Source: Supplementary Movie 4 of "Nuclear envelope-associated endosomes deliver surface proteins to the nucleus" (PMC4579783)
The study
The authors follow Pseudomonas exotoxin A (PE), a bacterial protein that binds the cell surface receptor LRP1 and is taken up by endocytosis, to find out where it travels inside cultured human cells.

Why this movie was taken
It is part of the live imaging of vesicles containing PE, with attention to those lying over or near the nucleus. The cells are most likely MG63 human osteosarcoma cells, as in the matching figure, with no stated genetic change; in that figure they were given labelled PE for about 1 h before imaging. Single panel, greyscale, spinning disk confocal (60x objective). The only signal is PE carrying a green 488 dye, shown as white; neither the nucleus nor the cell outline is labelled. The caption gives one image every 0.5 s over 15 min, but the file has only about 224 distinct frames, so the real interval per frame is uncertain. No clock or scale bar is visible in the frames supplied.

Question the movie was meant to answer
How do individual PE-containing vesicles behave over time, in position, number and fluorescence intensity?

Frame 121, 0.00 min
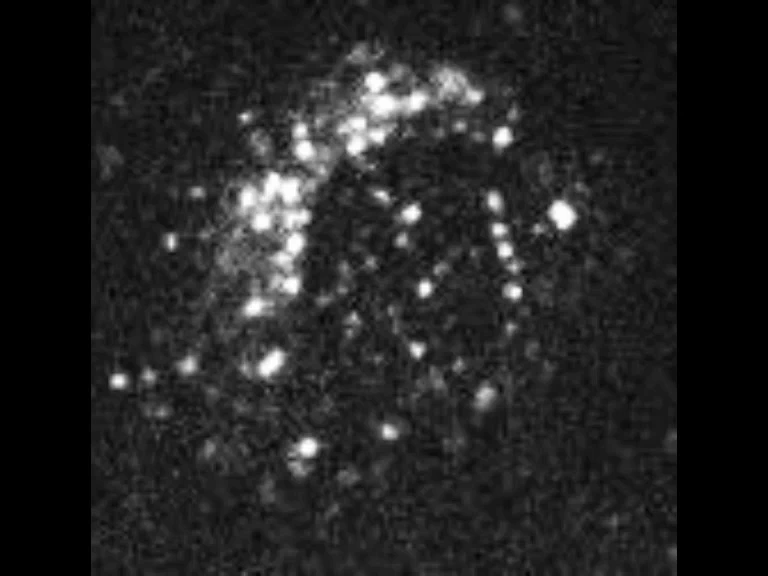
This cell is carrying a bacterial toxin through its own endocytic pathway. From other work, PE binds LRP1 at the surface, enters by endocytosis and passes through early endosomes; furin can cleave it on the way (PMC12208400). Part of it is carried back to the ER, using a KDEL-like signal, and reaches the cytosol, where it ADP-ribosylates elongation factor 2 and stops protein synthesis; much of the rest is degraded in lysosomes (PMC10358361). Microtubule motors normally carry these endosomes inward, and the vesicles can fuse, divide or release their cargo.

After about an hour of uptake, most of the detectable PE is packaged in discrete vesicles rather than spread through the cytoplasm. They crowd into a crescent around one side of a dark oval, which is probably the nucleus; the crescent is probably the perinuclear endosome and Golgi region near the centrosome. A file of separate vesicles runs just inside the opposite edge, so it probably lies over the nucleus near its rim, while a few vesicles sit further out in the cytoplasm. Counting the file, some two dozen puncta fall within the oval. Without a nuclear marker they could lie above or below the nucleus or in folds of its envelope; in a lamin-stained cell from the same study, PE puncta do lie on the nuclear surface.

The movie will test whether such vesicles stay put, move, merge, or lose their toxin signal.

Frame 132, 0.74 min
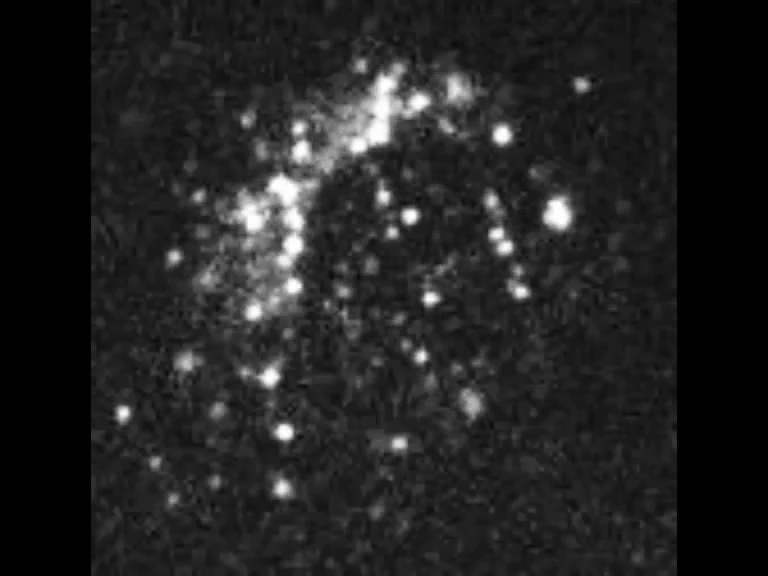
The toxin-carrying vesicles are behaving as two populations: tethered near the nucleus, mobile further out. The file along the nuclear edge and the brighter PE vesicles over the oval shift only slightly, suggesting confinement by membranes or cytoskeleton, although they could still lie above or below the nucleus. The crescent also persists while its vesicles rearrange.

Below the crescent, one bright vesicle moves outward, reverses and heads back toward it, separating from a dimmer companion. The reversal is consistent with switching between kinesin- and dynein-driven transport, but microtubules and motors are not visible. An elongated vesicle nearby becomes rounder, probably because two vesicles merged, although one passing over another would look the same.

The uppermost vesicle of the file dims. Because others drift in and out of the thin optical section, this does not establish toxin release.

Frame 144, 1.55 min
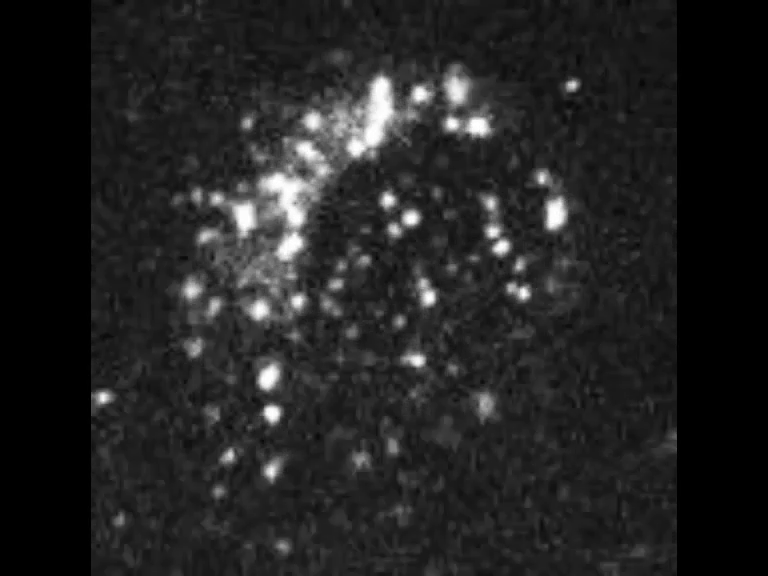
The outer PE vesicles are moving in short runs broken by pauses, as expected of motor-driven endosomes that repeatedly engage and lose their tracks. Below the crescent, the vesicle that had reversed earlier runs inward within about 8 s, leaving its dimmer companion behind, then stops just short of a rounder body and stays there for half a minute without merging. Meanwhile, one in the outer cytoplasm jumps inward within about 4 s, pauses, then steps back outward until about 1.2 min and stalls far out, so traffic still runs both ways.

The rounder body, which had just lost its elongated shape, is joined by a dim neighbour. By 1.01 min they touch and elongate together, and they then remain one bright body, probably through tethering and endosome fusion, although the neighbour could be stacked too close to resolve. The vesicle that only parks nearby shows that proximity alone did not bring immediate merging.

The nuclear-edge file and the trio over the oval hold their arrangement, supporting confinement. The file's uppermost vesicle is still visible, so its earlier dimming was not lasting loss of toxin.

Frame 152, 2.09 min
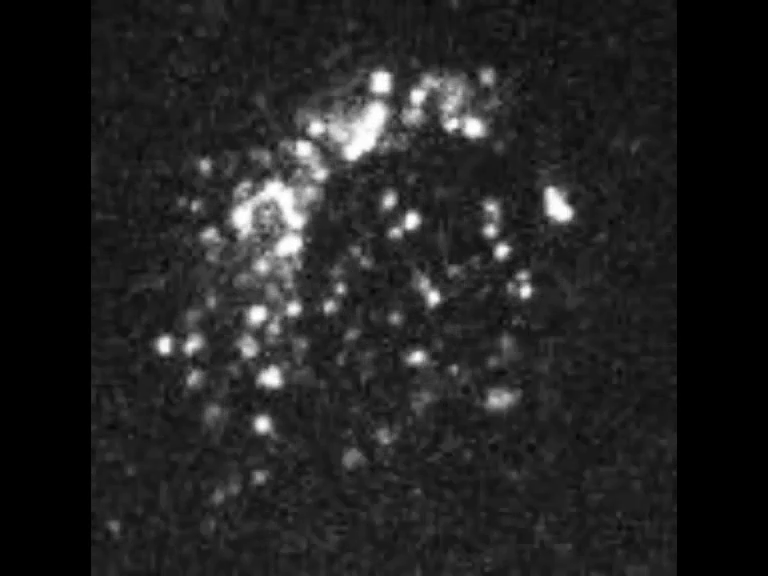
PE vesicles are still travelling both ways around a confined nuclear population, and close contacts are both forming and breaking. Beside the lower crescent, one vesicle moves steadily outward until about 1.9 min, then slows. Probably a single vesicle beyond the crescent's opposite end moves in toward it, fast at first, then by smaller, irregular steps. This fits intermittent motor transport.

The vesicle that had parked without merging drifts outward, then edges back, so its proximity was not a stable fusion commitment. A dim punctum appears beside the brighter body above it, then closes back onto it. This weakens my earlier fusion reading: the companion may have stayed separate, docked or overlapping.

Outside the nuclear-edge file, a small vesicle draws up to a larger one until they form one elongated body, through docking, early fusion or overlap. In the crescent, a rounded vesicle separates from a bright rod, by fission or by neighbours parting.

The file and trio keep their arrangement and show no lasting loss of toxin.

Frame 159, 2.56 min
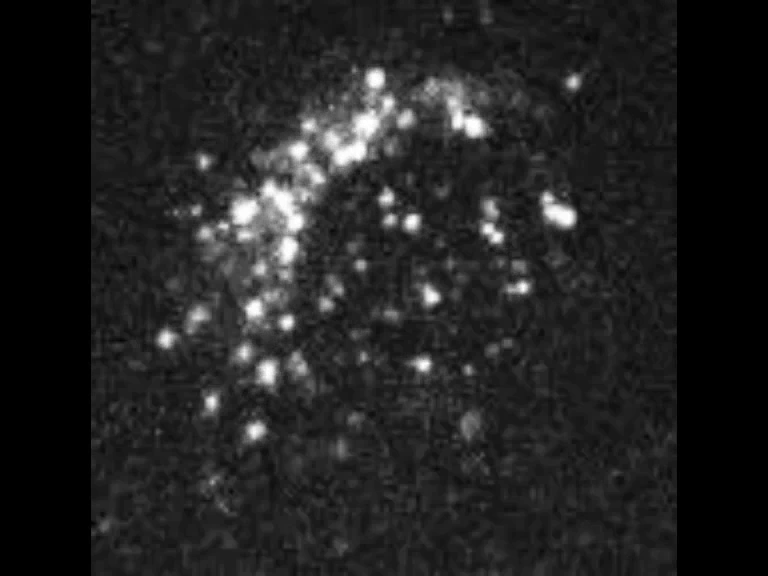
The cell is still shuttling PE vesicles both ways, and contact is still not settling clearly into fusion. At the far end of the crescent, probably the vesicle that had been moving inward lingers until about 2.3 min, then runs outward and curves along the cell's outer side. That pause and reversal fit a switch in motor activity. Below the other end, one vesicle moves outward while another shifts back toward the crescent.

The elongated body outside the nuclear-edge file resolves into two touching lobes, so docking or overlap now fits better than completed fusion. The file is less fixed than I described: its third vesicle glides slowly up to the second, suggesting loose tethering or sliding along the nucleus. The dimmest of the trio also shifts slightly beside its neighbours.

Near the lower nuclear edge, a vesicle moves within about 4 s, then stays there, fainter and blurred, probably leaving the optical section rather than emptying its toxin.

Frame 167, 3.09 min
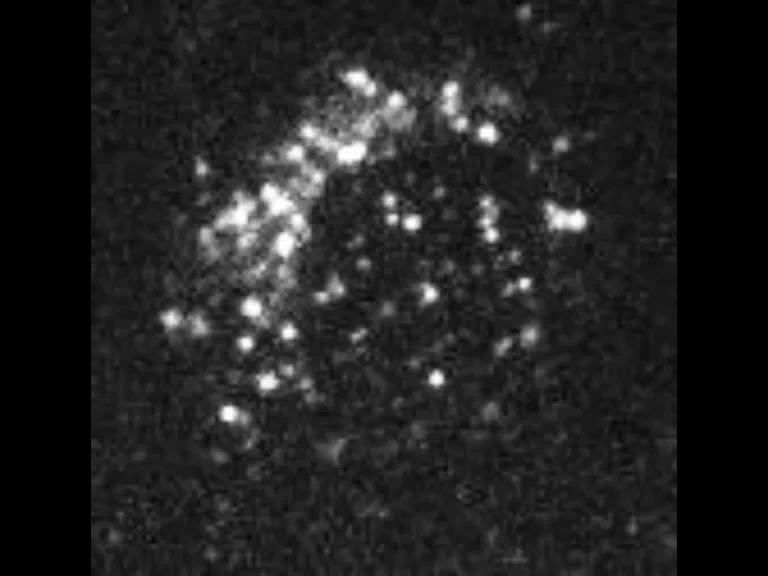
The cell keeps turning its PE vesicles around mid-journey. Below the crescent, one runs outward until about 2.8 min, then reverses and returns past its starting point by 3.03 min, consistent with a switch from kinesin- to dynein-led transport. It stops beside a fainter vesicle, probably the one that had moved inward and dimmed earlier; both remain resolvable, so this is close contact without demonstrated fusion.

On the outer side, the vesicle that had left the crescent's far end pauses until about 2.9 min, then runs back nearer the nuclear-edge file. The touching body outside that file separates further, its bright lobe shifting outward, which strengthens docking or overlap over fusion.

Along the lower nuclear edge, the blurred vesicle probably moves up beside the oval, becoming sharper and brighter by 3.09 min. If it is the same vesicle, its fading was loss of focus, not toxin release. The file and trio remain confined.

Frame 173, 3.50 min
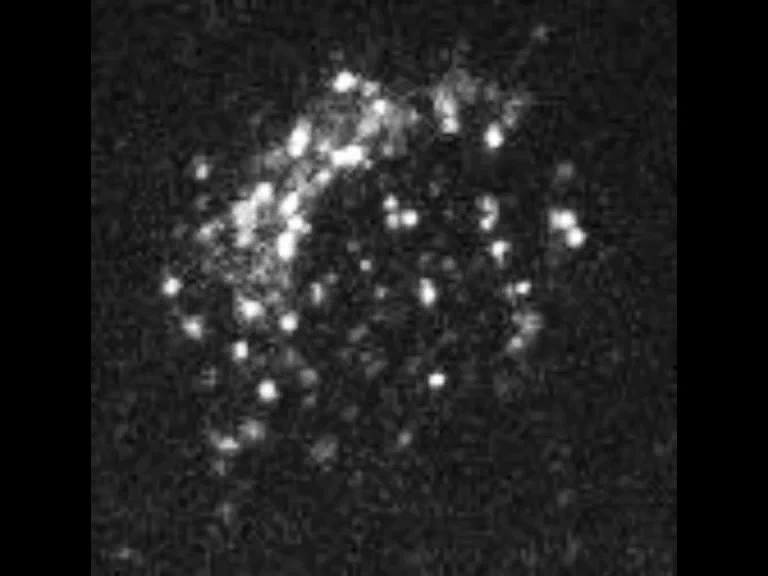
Much of the cell's PE traffic is now in brief encounters, with vesicles meeting and parting without clear fusion. Beside the lower crescent, the outer of two neighbours runs along the cell's outer side within about 4 s and then parks, a short motor-like run followed by recapture or tethering. Outside the nuclear-edge file, the two touching lobes pivot around each other but stay distinct, so I now favour docking over a steady separation. Near the file's lower end, two dim vesicles close up at 3.23 min, part, and draw together again.

The file's third vesicle slides away from the second from about 3.3 min, undoing its earlier approach and supporting loose tethering. Over the oval, a dim pair becomes a single short rod by 3.30 min, through fusion or overlap. The trio holds.

Below the crescent, a bright vesicle loses its sharp spot by 3.23 min, but a similar one sharpens beside it at 3.30 min, so focus change or movement explains this at least as well as toxin release.

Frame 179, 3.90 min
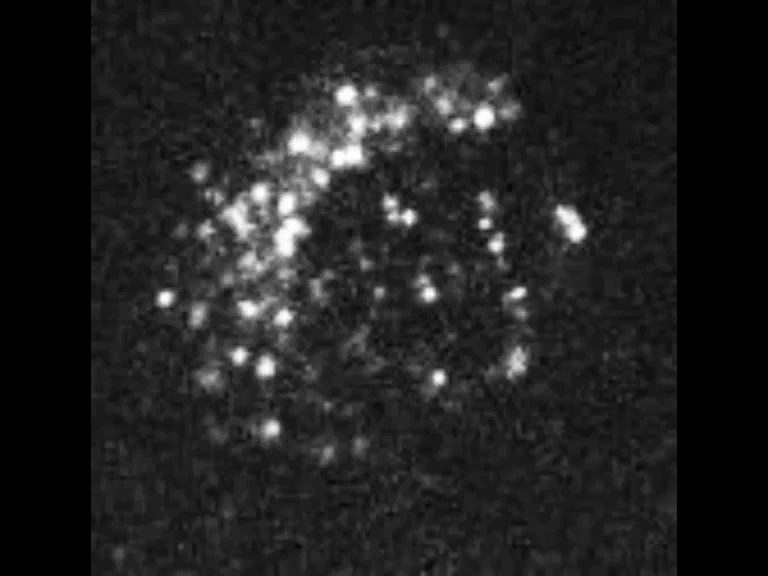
The cell is still gathering some PE vesicles into the perinuclear region and stopping others short. Below the crescent, a vesicle runs inward along the cell's outer side, stretched into a streak by its speed at 3.57 min, then parks by 3.63 min and blurs. This run-and-capture fits motor transport. A brighter neighbour stays put until about 3.77 min, then moves inward too. At the crescent's far end, another makes a quick step inward at 3.63 min, then creeps and settles among its members.

Outside the nuclear-edge file, a dim vesicle joins the two touching lobes, forming a three-lobed cluster that by 3.90 min is a compact rod, through fusion or overlap. Near the lower nuclear edge, one dim vesicle slides along the boundary until it meets another.

Over the oval, a short rod resolves into bright and dim spots, so it was probably two docked or overlapping vesicles, though fission is possible. The trio holds. Below the crescent, a blurred vesicle sharpens by 3.70 min, again showing that focus alters apparent toxin signal.

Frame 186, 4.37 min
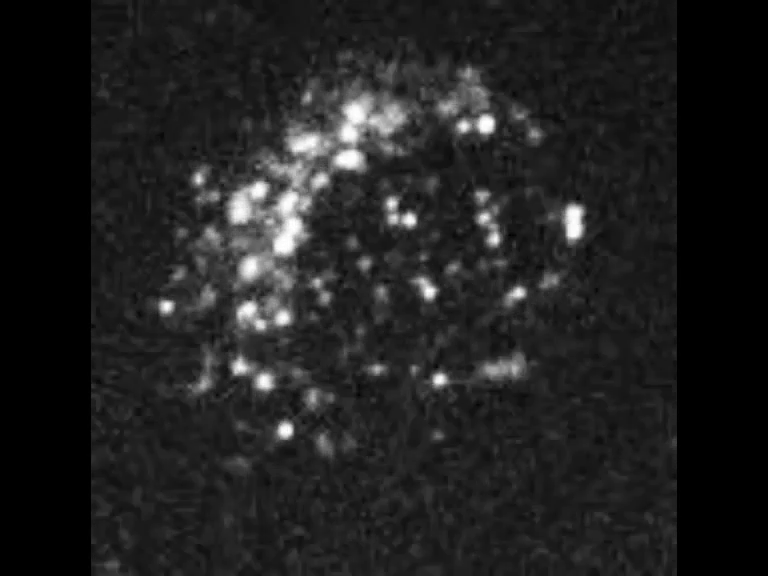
The cell is still bringing PE vesicles into contact, and most contacts remain reversible. In the crescent's upper arm, a bright vesicle slides inward to a neighbour; they form a continuous rod by 4.17 min, then resolve into two touching bodies by 4.37 min. That favours docking or overlap over completed fusion. The pair just below has stayed one compact body since about 4.04 min, so fusion is possible there, though close stacking would look the same.

Outside the nuclear-edge file, the compact rod opens into lobes, closes again and changes orientation, so its members are probably tethered and turning together. Near the lower nuclear edge, a compact cluster extends into a row along the boundary, either a chain of vesicles or a drawn-out tubule aligned with the cytoskeleton.

A dim vesicle probably leaves the crescent's far end outward after 4.17 min. Below the crescent, a bright one steps inward until about 4.17 min, then parks. The trio and file keep their arrangement, with no lasting loss of toxin.

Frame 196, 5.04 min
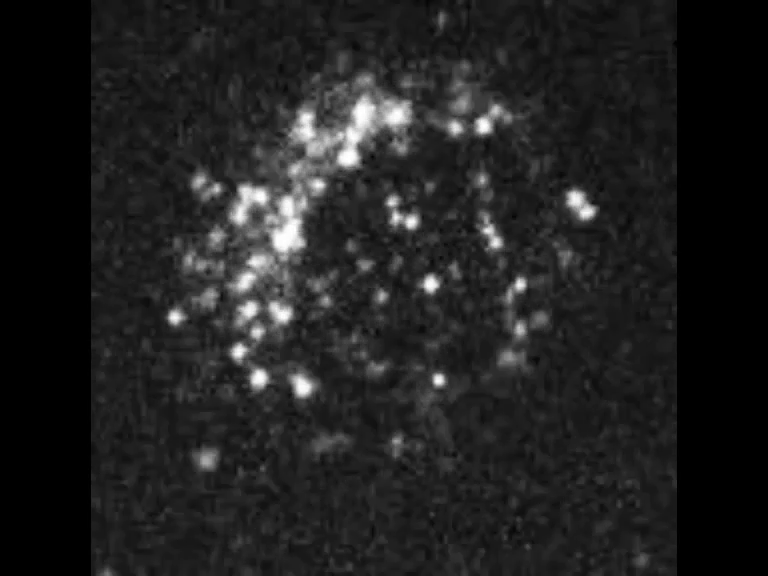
The cell continues to carry PE vesicles in bursts, inward and outward. Below the crescent, the parked bright vesicle shifts sideways and back, then runs inward between 4.91 and 5.04 min, as expected of a tethered endosome re-engaging a motor. It probably ends at a dim, elongated neighbour there; one bright body now occupies the site, through docking, overlap or early fusion. Nearby, a fainter vesicle does the opposite: it runs outward within about 8 s, reaching its new position by 4.84 min, and parks.

Along the lower nuclear edge, the row breaks into separate bodies by 4.51 min. They regroup as a rod, then spread along the boundary as three puncta, so a chain of vesicles now fits better than a tubule.

Outside the nuclear-edge file, the two lobes swing back and forth without separating, supporting a tether. Over the oval, the bright and dim pair becomes one round body from about 4.6 min, through fusion or overlap. The trio holds, but the file loosens: its lower two vesicles draw together while its upper part dims and stretches away, possibly through movement or focus.

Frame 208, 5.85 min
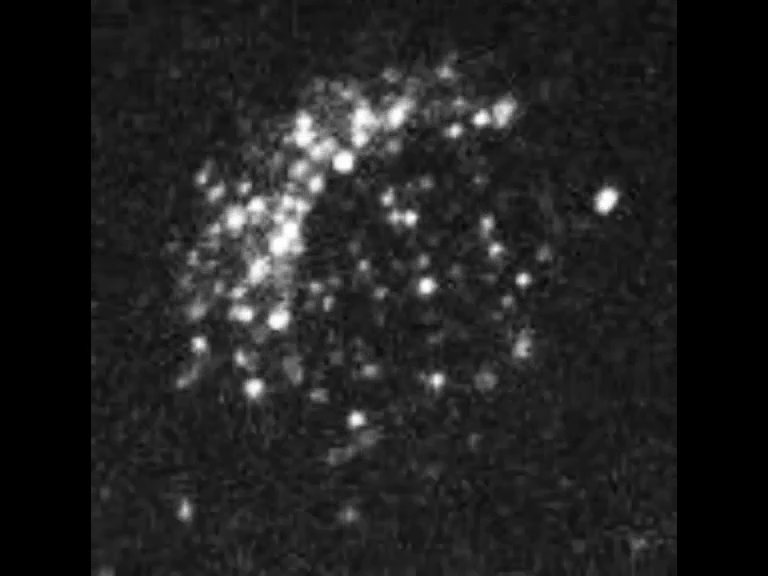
The cell's toxin traffic now leans outward. The bright body below the crescent stretches at 5.18 min, runs away along the lower nuclear edge until about 5.45 min, then parks. It leaves a faint signal behind and becomes smaller and rounder, so the dim partner it met probably stayed separate or was dropped during transport, although defocus could contribute. Beyond the nuclear-edge file, another vesicle appears to run outward within about 8 s and leave the field, consistent with kinesin-driven transport. The outermost vesicle below the crescent jumps out, appears to step back, then moves out again and pauses.

The paired lobes outside the file separate at 5.18 min, close into a rod, turn, and shift outward as one compact body, implying persistent coupling; fusion remains unproven.

The file loses its uppermost member. That vesicle creeps along the inside of the rim toward the crescent's far end, nearly reaching it by 5.78 min, then can no longer be told apart there. Its release shows that confinement over the oval can end, perhaps when a tether lets go near the rim. The next two vesicles of the file part again, while the trio holds.

Along the crescent's inner edge, vesicles align into a nearly continuous strand by 5.58 min, then resolve into beads, favouring a shared track over a lasting tubule.

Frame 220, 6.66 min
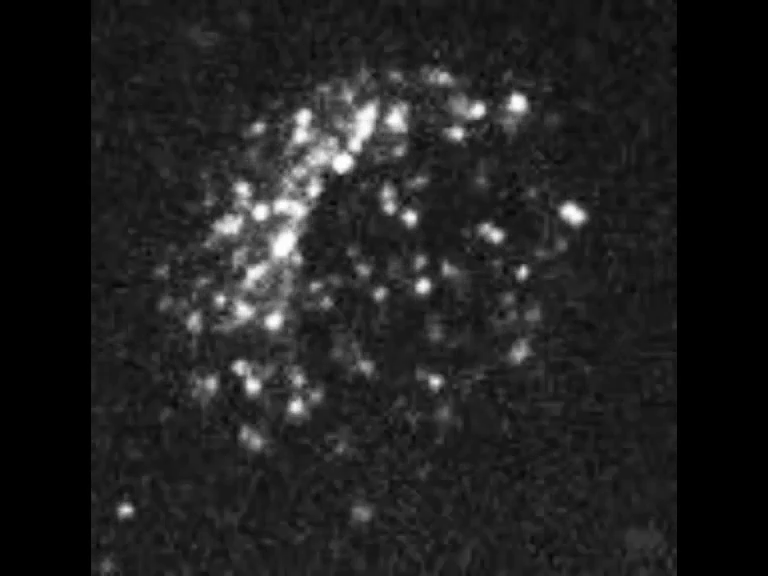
The cell's outward lean in PE traffic was temporary: carriers again run both ways. The paired body outside the nuclear-edge file drifts back toward the nucleus, lengthening by 6.39 min and turning by 6.66 min. Its lobes travel as a unit, which strengthens the case for tethering, though fusion remains possible. The bright vesicle parked by the lower nuclear edge stays there until about 6.52 min, then steps back toward the crescent, consistent with motor re-engagement. Probably the outermost vesicle below the crescent first shifts inward, then runs outward again.

At the crescent's far end, two neighbours draw into one round body by 6.12 min, while a faint strand appears to link it to an outer vesicle. This could be a membrane tubule or a motion trail. At 6.32 min the round body opens, and by 6.39 min an inner vesicle has slid clear of it toward the crescent, so docking or overlap explains at least part of that contact. The outer vesicle, last seen close beside the body at 6.26 min, is no longer separate; it may have joined it or left focus, so toxin release is not established.

The upper two of the file's remaining vesicles slide gradually into contact, so their confinement permits local movement; the trio broadly holds.

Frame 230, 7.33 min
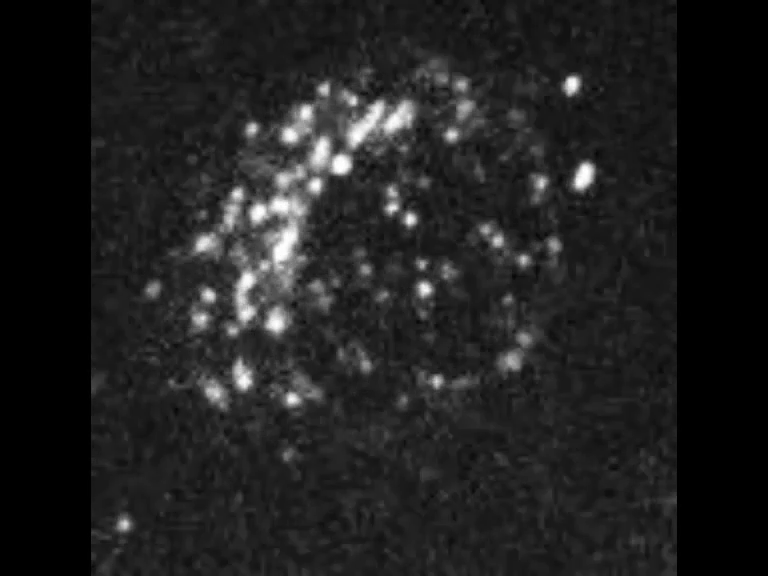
PE carriers that had travelled together at the crescent's far end are now being sent separate ways. The round body there opens into a bright vesicle and a dimmer companion by 6.79 min. The companion slides along the nuclear rim toward the file and settles by 7.13 min; the bright one shifts inward, then runs outward from about 7.0 min. Their separation weakens any fusion reading of the earlier round body, though fission remains possible, and the diverging paths suggest independent motor engagement.

The paired body outside the file jumps toward the crescent's far end within 8 s, then stays near there, turning as one compact unit, as expected of a run followed by tethering. In the outer cytoplasm, a dim vesicle probably returns toward the crescent's lower end.

The file's upper two resolve again and the third moves up toward them, so their contact was docking or overlap. The trio holds. In the crescent's upper arm, vesicles align into two parallel rods, perhaps along shared tracks.

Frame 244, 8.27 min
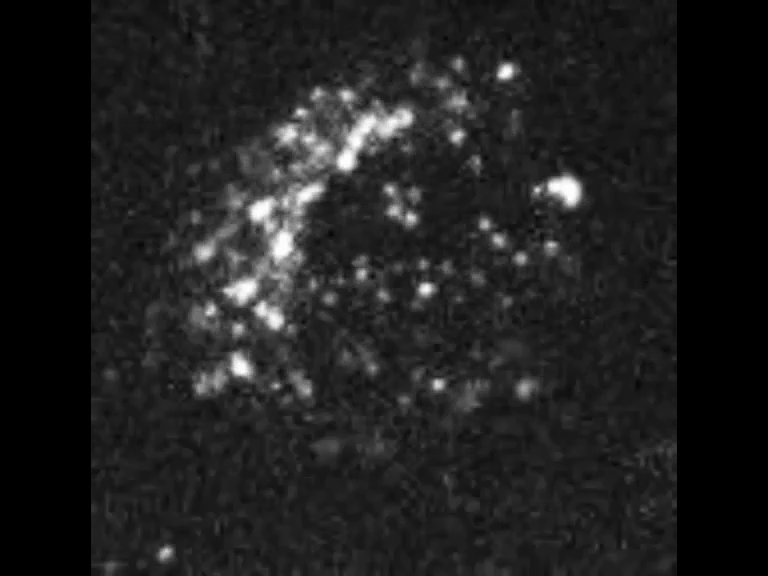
PE carriers are now gathering into one large body outside the nuclear-edge file, the strongest case yet for stepwise docking or fusion. A small vesicle arrives from the outer cytoplasm at 7.53 min and runs inward for about 12 s, consistent with dynein-led transport. It slows beside the elongated body, touches it at 7.80 min, and by 7.94 min only one round, brighter body remains. The vesicle by the nuclear rim then converges on it, forming an arc of distinct lobes at 8.14 min and a larger curved body with a faint tail by 8.27 min. Added cargo fits the brightening, but earlier contacts here reopened, so stacking or docking remains possible.

Nearer the crescent's far end, a bright vesicle jumps inward between 7.74 and 7.80 min, then parks, again resembling a dynein-like run and capture. Along the lower nuclear edge, a dim cluster slides along the boundary and opens into two by about 8.0 min, so its members were probably only loosely associated.

The crescent's two parallel rods meet as a beaded chain, arguing against stable separate tubules. The trio and file hold, although a dim vesicle draws up beside the trio.

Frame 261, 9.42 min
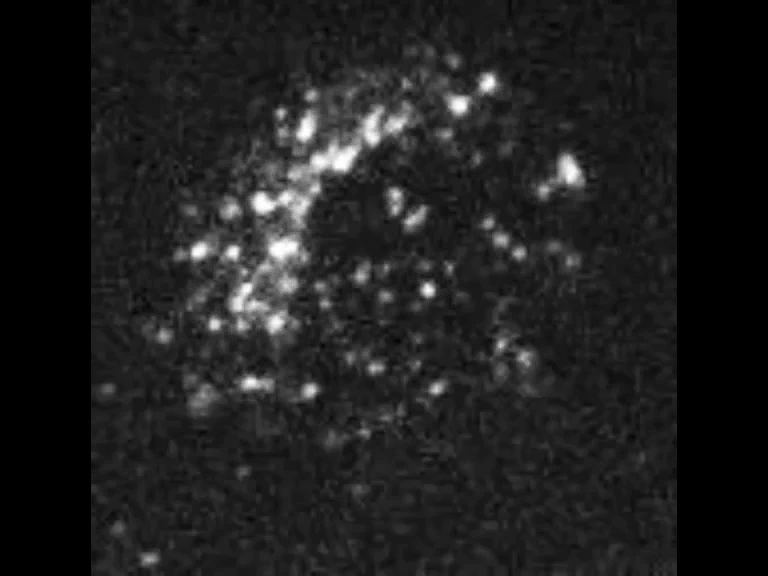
The cell is dismantling the cluster outside the nuclear-edge file and sending one member back toward the crescent. The large body opens by 8.48 min, and by 8.68 min a bright vesicle and a dimmer one stand clear of it. The bright one edges away by 9.01 min, then runs along the nuclear rim without a break, nears the crescent's far end by 9.22 min and moves in beside a neighbour by 9.42 min, as expected of a tether releasing and a motor engaging. I overstated the case for fusion here: the arc was at least partly docked vesicles, though the remaining bright body may still hold merged cargo.

Over the oval, the trio and its dim newcomer regroup into two short rods by 9.22 min, so these vesicles are confined but not fixed. They are also fading: summed PE signal over the oval is down to roughly two thirds of its starting level, against about three quarters elsewhere, so the dye loss there slightly exceeds shared bleaching. Focus drift or toxin release could each explain that excess.

The file's upper two touch by 8.88 min, pivot, then part by 9.22 min, again favouring docking or overlap. The crescent's beaded chain breaks, rejoins and breaks again, which fits vesicles sharing tracks rather than a stable tubule.

